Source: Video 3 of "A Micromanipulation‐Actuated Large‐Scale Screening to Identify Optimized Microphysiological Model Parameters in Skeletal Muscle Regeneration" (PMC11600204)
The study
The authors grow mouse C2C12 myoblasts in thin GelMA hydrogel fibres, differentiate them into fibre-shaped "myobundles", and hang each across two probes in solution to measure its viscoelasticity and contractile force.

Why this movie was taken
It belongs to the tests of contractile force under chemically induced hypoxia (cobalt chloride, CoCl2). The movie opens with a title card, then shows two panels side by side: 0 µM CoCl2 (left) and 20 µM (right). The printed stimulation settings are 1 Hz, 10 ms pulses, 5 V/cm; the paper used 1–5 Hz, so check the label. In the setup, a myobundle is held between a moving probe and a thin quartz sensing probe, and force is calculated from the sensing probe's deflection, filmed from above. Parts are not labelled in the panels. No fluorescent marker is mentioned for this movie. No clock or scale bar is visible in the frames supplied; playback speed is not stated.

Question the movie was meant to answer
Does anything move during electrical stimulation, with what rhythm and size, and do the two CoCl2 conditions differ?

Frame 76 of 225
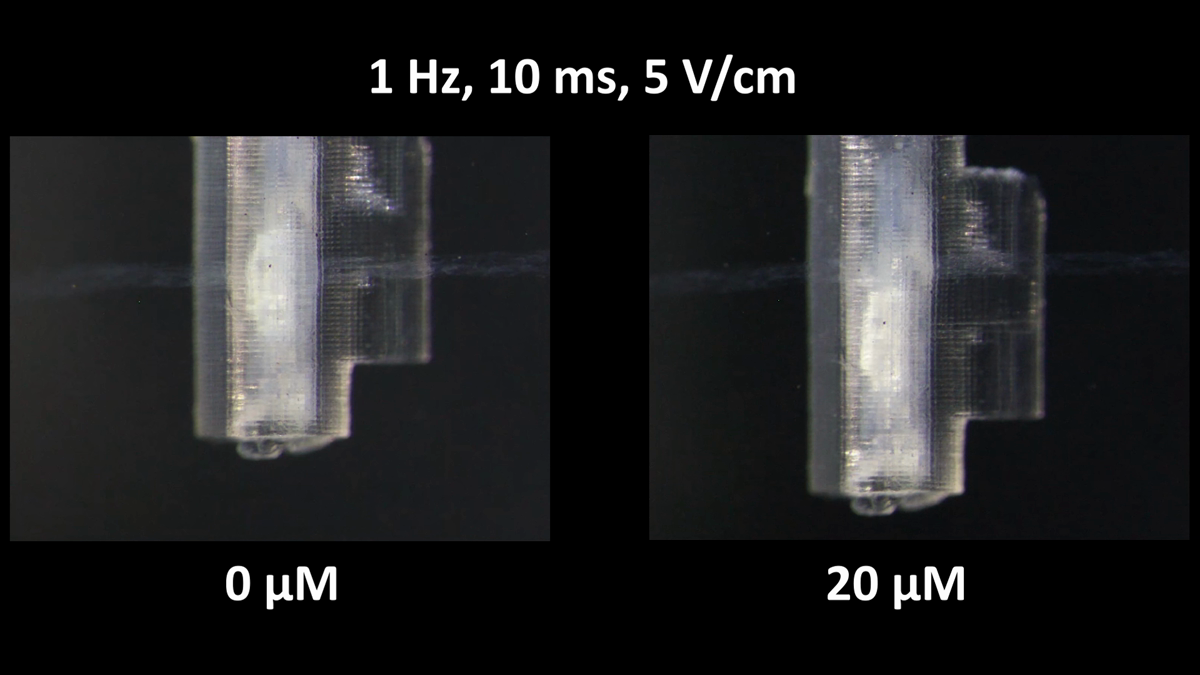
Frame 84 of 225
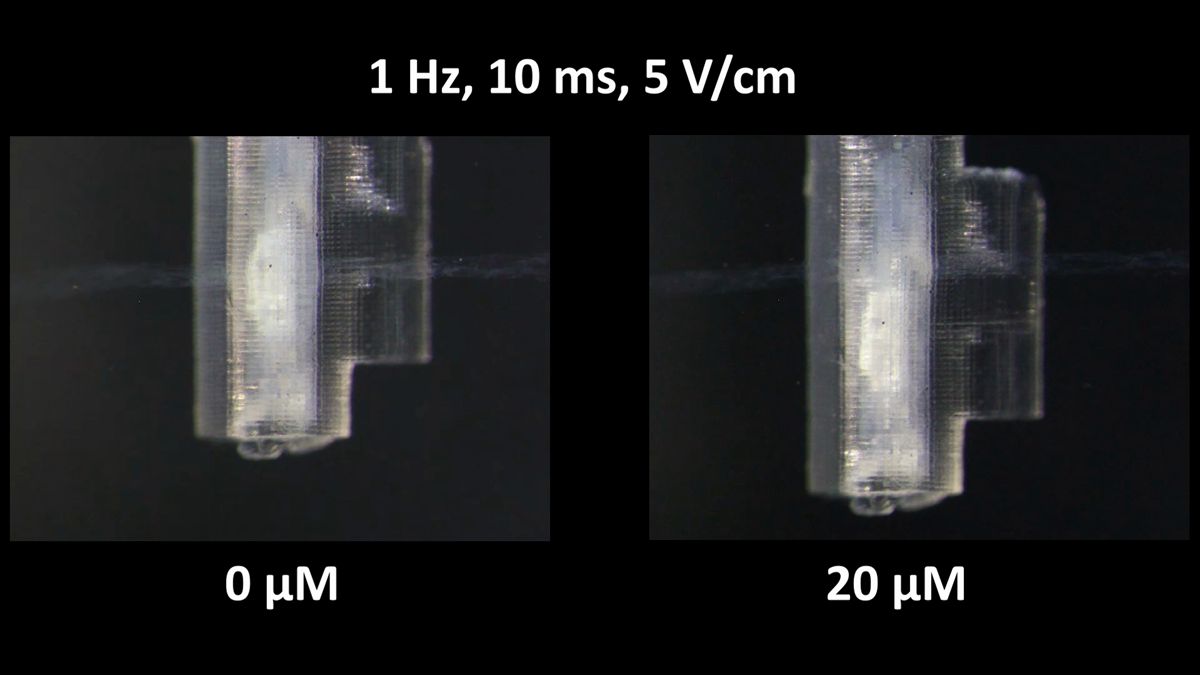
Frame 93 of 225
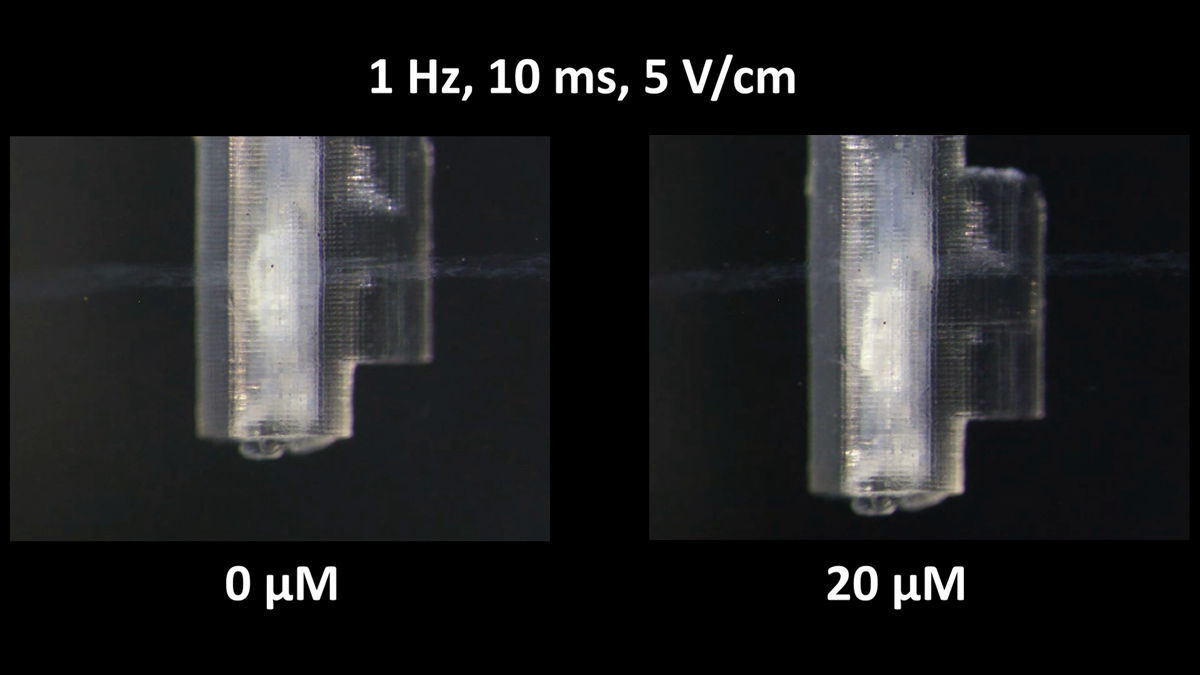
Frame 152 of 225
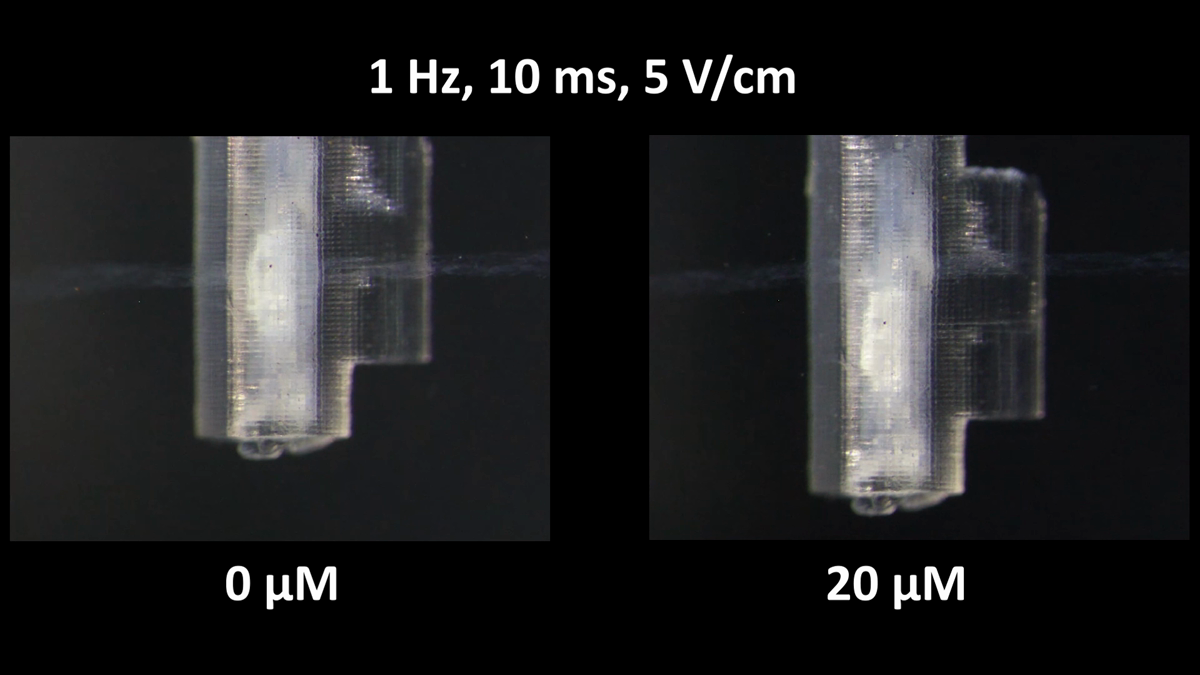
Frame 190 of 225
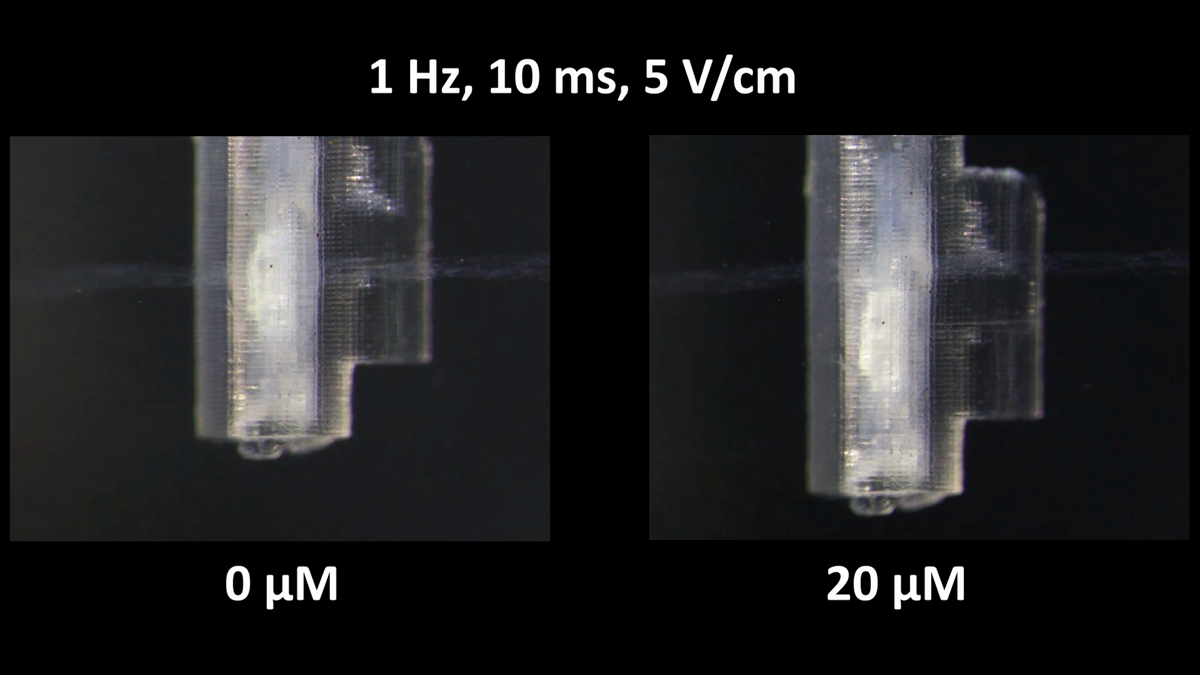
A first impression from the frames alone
The 20 µM muscle seems to keep its peak but lose its release, so the 'weaker' pull may be partly incomplete relaxation. Seen, by my earlier readings: the first 20 µM pull was about 1.3% of probe-body width, against about 1.5% at 0 µM. The probe then regained only about four-fifths of that pull, and later pulls were about 0.9%. Inference: a lost return of about a fifth of 1.3%, plus a 0.9–1.0% pull, puts later peaks close to the first peak measured from the original rest. Most of the 40% deficit would then lie at the resting end of the cycle, and the first pulls differ by only about 13%. Peak-from-zero and peak-to-trough force would give different CoCl2 effects. Residual crossbridge tension from slow calcium clearance would fit, but so would creep of the gel or slip and bedding-in at the probe. The movements are tiny, so measurement error matters.

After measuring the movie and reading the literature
Cobalt-treated muscle's probe shifts after first pull
In the single cobalt-treated clip the sensing probe stops about a fifth short of its starting point after the first pull, but it is not slow to return and its later peaks also fall, so slow muscle relaxation is not supported and the cause of the one-time shift remains untested.

What cannot be tested comes first. There is one clip per dose, no view of the moving probe, no rest after stimulation and no myosin block. Any cause given here is inference, and nothing can be attributed to cobalt.

The first reader proposed that the treated muscle pulls nearly as hard but fails to let go. Part of that is in the pixels. Sub-pixel tracking gives first pulls of 2.30 px at 0 µM and 1.95 px at 20 µM, a 15% difference. In 6 of 6 treated troughs the probe stays 16-22% of its first pull short of the start; in 6 of 6 control troughs, 3-8%. The step is seen in 5 of 5 probe regions.

The rest does not hold. Treated peaks fall from 1.95 to 1.68 px. Raised troughs never make up most of the shortfall: 40-44% in beats 1-2 and 19-29% in beats 3-6. The treated probe does not release slowly: the fall takes 5.4 ± 0.6 frames against 6.0 ± 0.4 in control, six falls each. The first treated trough is nearly flat, though beats 2-5 drift much as control does. Slow calcium clearance should stretch the decay or accumulate; neither is seen. 

I lean towards a mechanical cause, but the evidence is mixed. For it: one step, no build-up, and falling peaks. Debris beside the bundle swings with the probe in both panels, up to 7-9 times as far, so something larger than the probe's motion is at work. One of two treated-panel particles shows a similar incomplete return; the other does not do so consistently. Against it: I found no slip between bundle and probe on the pulled side, and the tail shift seen at 20 µM also occurs in control without a baseline step. Pulled-side bundle leads the probe and debris lags it, so the pull reaches the probe through the bundle, which suits muscle as well as an outside pull. Simple gel creep would lower resting tension, the wrong sign. I put settling at 40%, a changed drive at 30%, sustained active tension at 15%, and slow calcium clearance at 5%.

The paper does not report the step. By eye, Figure 5d has the 20 µM trace returning near its passive line and the control troughs higher, the reverse of the idea. Figures 1, 2 and 6 and the supplement text add no stimulated traces. The nearest known effect, sustained force in lizard and frog muscle, builds over a fatigue run. A review already advises using whole contraction profiles. What remains is small: in this clip the dose difference is about 27% from rest but 37% peak-to-trough in later beats.

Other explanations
(1) Change in external drive or bath motion after the first cycle (~30%). For: 3 of 3 well-tracked debris particles swing with the probe; two move 7-9 times as far (20.4 against 2.33 px; 14.3 against 1.96 px), the third about 3.6 times; bundle on the pulled side moves 1.6-1.9 times as far as the probe. One of 2 such particles in the 20 µM panel has a clear unreturned fraction (20-33% vertically) and later swings of 0.65-0.68. Against: the other 20 µM particle is inconsistent (1-21%, noisy), with swings 0.77-0.85; debris lags the probe by 0.3-1.5 frames while pulled-side bundle leads by 0.2-0.5, so bath flow is not the leading driver. Particle A also drifts sideways, so part of its offset may be drift. 
(2) Sustained active tension without slowed decay (~15%). For: sign of shift, no slip seen on the pulled side, bundle offset in proportion to the probe. Against: peaks fall, no build-up, not in Fig. 5d. 
(3) Slow calcium clearance as proposed (~5%): against it, 20 µM falls are no slower than control and the first trough is flat. 
(4) Gel creep or slip at the moving end (~5%): fits falling peaks, wrong sign for the trough. 
(5) Tracking, codec or splice artefact (~5%): one small vertical jump per panel (0.08-0.16 px) and ten near-repeated 20 µM frames, but the horizontal step is in 5 of 5 regions and the bundle.

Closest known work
Nearest: PMC11832124 (opened, passages): 'sustained force', active force failing to return to baseline between contractions in lizard jaw and frog muscle. Same: resting end above the start. Differs: baseline rises over a fatigue run in specialised muscle; here one step after one pull, no build-up, one clip, cause unknown. 
PMC9126583 (opened, passages): review advising full contraction-relaxation profiles over peak force and noting constructs may need to stabilise; it already covers the measurement lesson. 
PMC5518201 (opened, keyword passages): hypoxia lowers maximal force in engineered muscle; only a 100 Hz tetanus method passage matched. 
PMC5494548 (opened, keyword search): CoCl2 in C2C12 myotubes; no match for force, contraction or calcium. 
PMC11600204 (source, opened): no resting-end analysis. 
Left as new: only an unexplained one-clip baseline step.

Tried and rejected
Tracker bias: rejected. Single-edge artefact: rejected, 5 of 5 regions. Looped footage: no near-identical non-adjacent frames. Slower relaxation at 20 µM: rejected, 6 falls against 6. 'Peak kept': rejected, 14% fall. 'Most of deficit at resting end': rejected in 6 of 6 beats, though 40-44% in beats 1-2. Slip at the probe: not found on the pulled side; a tail shift also occurs in control. Bath flow as leading driver: debris lags the probe. Literature on stimulation-linked motion or baseline rise in engineered muscle: no match found. Force in µN not calculated: no scale bar. 'Artefact' is my likeliest class, not a demonstrated one.

